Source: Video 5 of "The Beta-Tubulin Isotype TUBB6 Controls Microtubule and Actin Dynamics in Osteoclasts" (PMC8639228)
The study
The authors knock out the Tubb6 gene by CRISPR/Cas9 in the mouse cell line RAW264.7, turn the cells into osteoclasts (giant multinucleated bone-resorbing cells) with RANKL, and compare the microtubule and actin cytoskeletons of knockout and wild-type cells.

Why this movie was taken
It is the wild-type control of a pair; Video 6 is the Tubb6 knockout. The cell expresses LifeAct-mCherry, which labels filamentous actin, shown here in greyscale (brighter means more label). The close-up was made to follow single podosomes, the small actin-rich adhesion structures of osteoclasts, seen as bright dots. It is a single panel, filmed live at 37°C on a spinning disk confocal microscope with a 100x objective. The field is 16 µm wide. The printed clock (min:sec) runs from 00:00 to 09:58. The methods state one image per second for 10 min, but only about half of the file's 600 frames are distinct, so the image may change about every 2 s.

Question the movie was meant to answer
How do individual podosomes behave over time in a wild-type osteoclast, and how long does each one persist?

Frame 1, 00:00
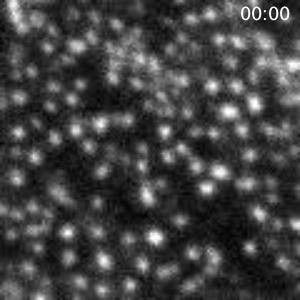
This osteoclast grips its substrate through podosomes, each built around a core of Arp2/3-branched actin that polymerises against the ventral membrane. In other work, the core is surrounded by integrins and adaptor proteins such as vinculin and talin, with looser actin cables linking neighbours. LifeAct-mCherry reports mainly the dense cores, so a dot's brightness roughly tracks how much filamentous actin its core holds. Cores live only minutes because assembly is balanced by turnover and myosin-linked disassembly. Osteoclasts gather podosomes into clusters, rings and a peripheral belt, or a sealing zone on bone, and microtubules are known to help stabilise these arrangements. The wild-type cell therefore sets the normal podosome lifetime against which loss of the TUBB6 tubulin isotype can be judged.

At the start, the cell holds many podosomes, mostly separate cores well under 1 µm across and often 1–2 µm apart, with no belt or ring evident in this small field. Intense cores lie beside faint ones, so the population is probably at mixed stages, though a still image cannot tell growing from dissolving. Some cores touch as pairs or elongated bodies, which could be splitting, fusing or simply adjacent. Hazy actin among the upper cores may be the interconnecting network or slightly out-of-focus cortex.

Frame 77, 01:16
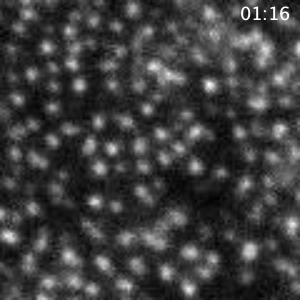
The osteoclast is replacing podosomes one by one while keeping the array populated, so its adhesion is a steady turnover of actin cores. One of the brightest cores, in the right half of the field, held its intensity for about 15 s, then stretched, dimmed into a broad patch and broke into faint remnants that were almost gone by 01:16. Its close neighbour stayed compact and bright throughout, and another bright core lower down faded in place without obvious splitting. Disassembly is therefore decided locally, probably when Arp2/3-driven assembly falls behind filament severing and myosin-linked disassembly; the stretching could also be a failed fission.

Elsewhere cores gained actin: a faint one left of centre became bright within about 40 s, and a distinct core emerged from nearby diffuse signal. Another bright core in the lower centre elongated and became a loose cluster, suggesting fission, though new assembly alongside it is possible. The upper haze also rearranged, so at least part of it is dynamic actin. Full lifetimes cannot yet be measured, because the dissolving cores predate the recording.

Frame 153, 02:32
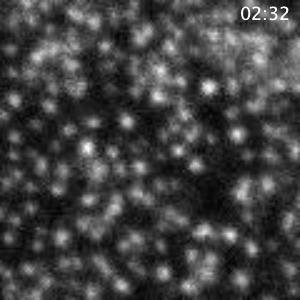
The osteoclast keeps turning over podosomes individually, but it also remodels whole neighbourhoods. In the upper left, separate cores gave way to a cloud of diffuse actin, strongest around 02:07–02:19, which was partly resolving into brighter bodies by 02:32. A similar haze in the lower left had come and gone earlier, and the curved actin body in the upper right spread into haze. These clouds may be loose branched actin that disperses old cores and seeds new ones; patchy membrane lifting is an alternative.

Right of centre, the cell crowded about eight cores into a small group by 01:53, many only 0.6–0.9 µm apart. Its members rose at different times, and by 02:32 several had blurred, so even tight neighbours did not turn over as a unit.

Single cores also differ. One left of centre stayed bright for about 50 s, then dimmed into a patch; nearby, a faint spot grew into a bright core over roughly a minute. The intense core in the upper right has held its place since 00:00, its actin dipping near 00:45 and 01:45 and recovering each time. Such in-place cycling resembles podosome oscillations in other immune cells (PMC10202956).

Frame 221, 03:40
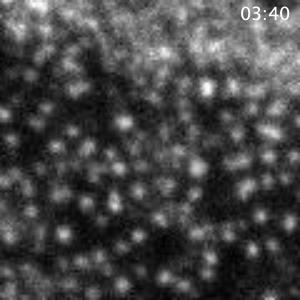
The osteoclast is extending its diffuse actin network while podosome turnover continues beneath it. Haze from the upper right spread across the top, growing from under 10 to about 35 µm² between 02:45 and 03:40, mostly after 03:06, and separate upper-centre cores lost their outlines in it. This could be a wave of loosely branched actin that disperses or masks cores. Local membrane lifting remains possible, but general defocus is unlikely because the intense core just below the haze stayed sharp and in place, as it has since 00:00.

That core's right-hand neighbour gained actin until about 03:29, then dimmed, while another about 2.5 µm below it faded steadily. Nearby podosomes therefore follow separate clocks, perhaps set by local assembly and severing. A core near the centre grew brighter and broader.

The paired cores at mid-right brightened as a joined body until about 03:06–03:17, then dimmed and separated, consistent with fission but not proof of it. A lower-right cloud cleared to leave two compact cores. Two cores had stood at nearly the same spots before the cloud formed around 02:20, so the haze may have masked or weakened existing podosomes rather than seeded new ones.

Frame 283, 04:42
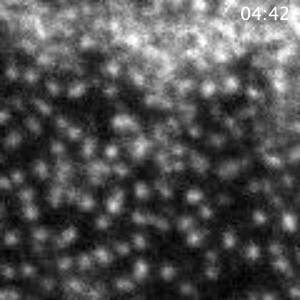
The osteoclast pushes its diffuse actin further across the upper field, from about 35 to 50 µm² by 04:15, after which the spread slows and reaches down the right edge. Podosomes keep turning over beneath. The elongated cores beside the advancing haze dissolved, but three compact cores persist at its border. The third condensed from a patch of haze after about 04:11, consistent with diffuse actin seeding podosomes or clearing to reveal one. A darker pocket opened around them from 04:21, so the network is probably being cleared locally as well as built; membrane lifting remains possible.

The intense core under the haze slowly dimmed to match its right-hand neighbour without moving. It has been present since 00:00, more than four and a half minutes, so some podosomes greatly outlast their neighbours. By contrast, the broad core near the centre lost most of its actin around 04:00, suggesting its broadening preceded collapse. The joined bodies at mid-right also faded to remnants, weakening the case for productive fission there. Left of centre, a bright core stretched sideways while a new actin body assembled just below it, keeping the array populated.

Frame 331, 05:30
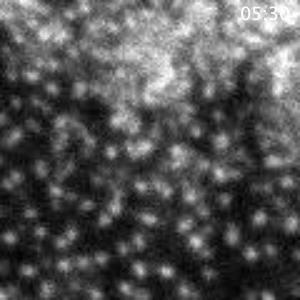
The osteoclast is concentrating actin inside the upper network while the podosomes along its lower border lose theirs. Within the haze, a band about 2 µm long brightened from about 04:50 and stayed intense to 05:22, then softened by 05:30; another tall dense body strengthened near the right edge. The haze as a whole hardly spread until about 05:15. Such local strengthening fits bursts of actin assembly better than simple defocus, though membrane movement or bundling could contribute. Two of the three border cores had faded by about 05:06. The long-lived one is weakening but still visible at 05:30, so it has occupied one site since 00:00, at least five and a half minutes.

New cores compensate. Right of centre, a faint patch rose steadily over about 40 s into a compact core, and two other diffuse patches nearby gained bright cores, again linking loose actin to podosome birth. Left of centre, several cores gave way to a faint arc as adjacent haze cleared, suggesting local reorganisation of the network. The sideways-stretched core became a broad patch rather than clearly dividing, whereas a chain below it tightened into one core.

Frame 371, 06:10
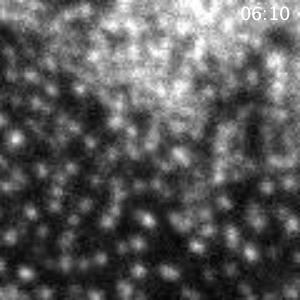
The osteoclast is reorganising its upper actin network into smaller dense patches while podosome birth and loss continue around it. The intense band softened within about 15 s, and several bright bodies then stood out across the network. The redistribution suggests continuing local actin assembly and disassembly, though membrane movement could contribute. At its border, the long-lived core that has been present since 00:00 fades to a weak spot but does not vanish.

Within the darker pocket to the right, a faint spot became a distinct core by about 05:50 and persisted, dimmer, at 06:10. Podosomes can thus probably form in cleared areas too, not only from haze. Below it, a compact core that had brightened until 05:43 spread into a patch and, with actin just beneath, formed a column over 2 µm long by 05:57; elongation here need not be fission.

Near the centre, a joined body dissolved by about 05:50, while its right-hand neighbour peaked later, around 05:45–05:57, and then broadened. At the left edge, an elongated core instead condensed into one of the brightest, mostly after 05:57. Neighbours still follow separate clocks.

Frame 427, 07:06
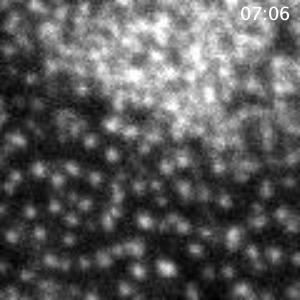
The osteoclast extends its actin network into the darker pocket on the right while still building compact cores inside it, but the network's total spread barely changes, so this is mainly redistribution. The pocket narrows mainly after 06:29, and haze replaces the upper part of the tall column by about 06:47, leaving a distinct core near its base. Within the network, one faint spot brightened over about 40 s into a strong core. It lies within about 0.3 µm of the long-lived border core, which had faded but stayed traceable, so an old podosome may be rebuilding its actin rather than a new one forming. Haze hides the detail, so identity is only probable.

Below, the left-edge core stayed intense until about 06:38, then dimmed and stretched, so its bright phase lasted roughly a minute. In the lower centre, an elongated core that has occupied its site for minutes compacted and strengthened again, a clearer case of in-place recovery. Just right of centre, a faint patch beside an existing core became a second core, resembling a split pair but more consistent with new assembly alongside. Several left-of-centre cores also gained actin, keeping the array populated as others faded.

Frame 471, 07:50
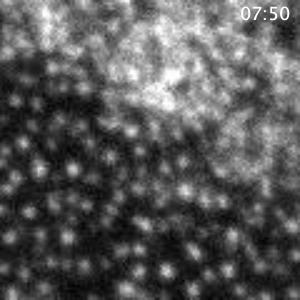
The osteoclast is redistributing actin within its upper network, while the array below continues one-for-one podosome replacement. From about 07:28 the network's central part gained an intense irregular patch about 2 µm across that lasted to 07:50. The lower margin below it thinned, even as a diffuse lobe filled in at mid-right. These opposite changes along one margin fit local assembly and disassembly better than overall defocus, though membrane movement remains possible. A strong core inside the network lost its outline by about 07:28, so assembly there does not ensure persistence.

Outside the haze, two cores left of centre and lower left became bright and compact by about 07:43, and a weak lower-right core strengthened. Just right of centre, a broad core tightened while a faint neighbour rose, making a row of three. Meanwhile, a nearby cluster dissolved into haze and several lower-right cores dimmed or stretched. The bright lower-centre core remained in place throughout, slightly dimmer, so lifetimes still differ widely between close neighbours.

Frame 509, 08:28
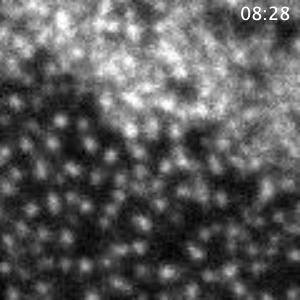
The osteoclast is breaking up the dense actin patch within its upper network even as the network reaches its widest, nearly 80 µm² at about 08:15, with haze spreading into the upper left. From 07:50 to about 08:15 the patch resolved into an upper arc and a short band along its lower side, while the gap between them widened until about 08:22 and then partly refilled. The band next split into compact bodies. Local clearing beside persistent dense actin suggests severing and reassembly, perhaps with contractile rearrangement; membrane lifting could also open the gap.

At the network's lower border, one core persisted while a neighbour grew from faint haze into a distinct core by about 08:15, again consistent with podosome assembly at this edge. The right-hand lobe merged with the main network.

In the array below, the broad core just right of centre lost its actin to fainter patches, and the two bright left-hand cores dimmed and stretched. Cores just above them strengthened, maintaining the population. The lower-centre core remains at a site occupied since before 00:45. Its actin peaked near 02:45, 05:45 and 07:45, with weak phases between, so it either oscillates or has been replaced on the spot.

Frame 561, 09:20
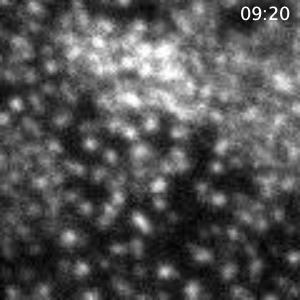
The osteoclast is withdrawing its upper actin network, which shrinks by about a third from 08:28, and podosomes come clear at the edges. The earlier gap filled by about 08:45, as a smaller one opened to its left. By 09:20 dense actin still lay across the network's centre, no denser than before, while haze thinned at the upper left, leaving separate cores, and along the lower border, where two persistent cores now stand clear. These cores could have been masked by haze rather than newly built. Local filament loss fits a retreat that spares the centre better than defocus.

Loss and gain stay paired. At the left, several distinct cores blurred into a new haze, mostly after 08:54, losing roughly half their contrast together, consistent with shared dispersal of core actin, though membrane lifting is possible. Below the network, one core brightened until about 09:03, then broadened into a dimmer patch within some 17 s, while another just below it strengthened. At the right, a strong core emerged within haze by about 09:03. The long-lived lower-centre core remains, its site now occupied for more than eight minutes.

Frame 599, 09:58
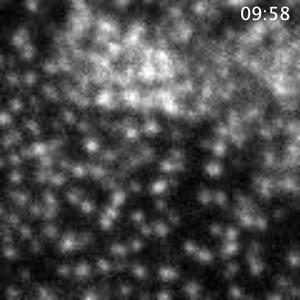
The osteoclast keeps withdrawing its diffuse actin, whose extent falls by over a third from 09:20 to about 33 µm² by 09:45, while the lower margin condenses into discrete bodies and the dense centre loosens. One body brightened out of haze mainly after 09:39, forming a row of three along the margin by 09:58. To the right, a strong core blurred into a spreading actin cloud, separated from the main network by a thinner lane. The haze at the left was densest near 09:24 and has only partly cleared. Weak cores now dot it, but the earlier sites there did not regain their contrast, which favours replacement over simple unmasking.

Below, an elongated core that had lasted over four minutes lost most of its actin by about 09:39, leaving weak cores nearby, and the broad patch faded away. Neighbours right of centre and at lower right strengthened. One lower-right body lengthened, then resolved into two cores, suggesting fission, though adjacent assembly is possible.

Several cores outlast the recording, including the lower-centre one, whose site has been occupied for about nine minutes. In this wild-type cell, podosomes thus persist from under a minute to many minutes, without a ring or belt forming here.

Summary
The osteoclast holds its substrate through podosomes, whose actin cores are built and dismantled continually, so the array outlasts most of its members. In other work, cores grow by Arp2/3-driven branching and shrink by filament turnover and myosin-linked disassembly. At 00:00 the cell had mostly separate cores, about 1 µm from their nearest neighbours, with patchy haze in the upper field. Until about 03:00 cores brightened, stretched and dissolved largely independently, while local actin clouds and one crowded group of cores came and went. From about 03:00 diffuse actin spread quickly across the upper field, to about 50 µm² by 04:15, then crept on to nearly 80 µm² at 08:15. Its dense patches kept forming and breaking up. It then withdrew to about 33 µm² by 09:45, split by a thinner lane. Below it, one-by-one replacement kept the podosomes numerous throughout. No ring or belt formed in this field.

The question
The movie answers this for one field. Wild-type podosomes mostly stay within about half a micrometre of one place while their actin rises, broadens, fades or sometimes separates into two bodies. Where haze did not interfere, their actin fluctuated almost independently of neighbours at any distance. Cores that appeared during the movie typically lasted one to two minutes, and roughly 10–20% lasted over five. This fits the 1–5 min average cited for podosomes (PMC3457939). The range is wide: one bright core was lost by 01:16, one near the upper haze lasted from 00:00 to beyond 05:30, and a lower-centre site stayed occupied from about 00:45 to the end. The longest values are minima, and a core rebuilt on the same spot would look like one survivor; haze also cuts some tracks short. Video 6 gives slightly shorter times by the same count, but one field per genotype cannot establish a TUBB6 effect.

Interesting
First, long-lived cores cycle. The upper core dipped and recovered about once a minute early on, and the lower-centre core weakened near 04:00 and 06:15 and rebuilt in place. In other work, actin in osteoclast sealing-zone cores oscillates with a period near 100 s (PMC9255968). Persistence may therefore mean repeated rebuilding. I am confident of the recoveries, less so that each is a single podosome. Imaging vinculin or paxillin through the weak phases would tell.

Second, the diffuse network spread fast, plateaued and withdrew. It could be a wave of branched actin or cortex moving into focus; podosome clusters in other immune cells show wave-like coordination (PMC10202956). Haze also surrounds podosomes in the knockout field, so it is not special to wild type. I am confident of the spread, but not of its cause. Z-stacks or TIRF with a membrane marker would separate these, and Arp2/3 inhibition would test the wave.

Third, cores emerging from haze are not all new. At lower right by 03:40 they returned to nearly the spots held before the cloud, whereas at the left by 09:58 the earlier sites stayed weak and other cores stood there. Haze may mask, weaken or replace podosomes in different places. Confidence is moderate. Imaging Tks5 or vinculin alongside LifeAct would show which adhesion sites survive.

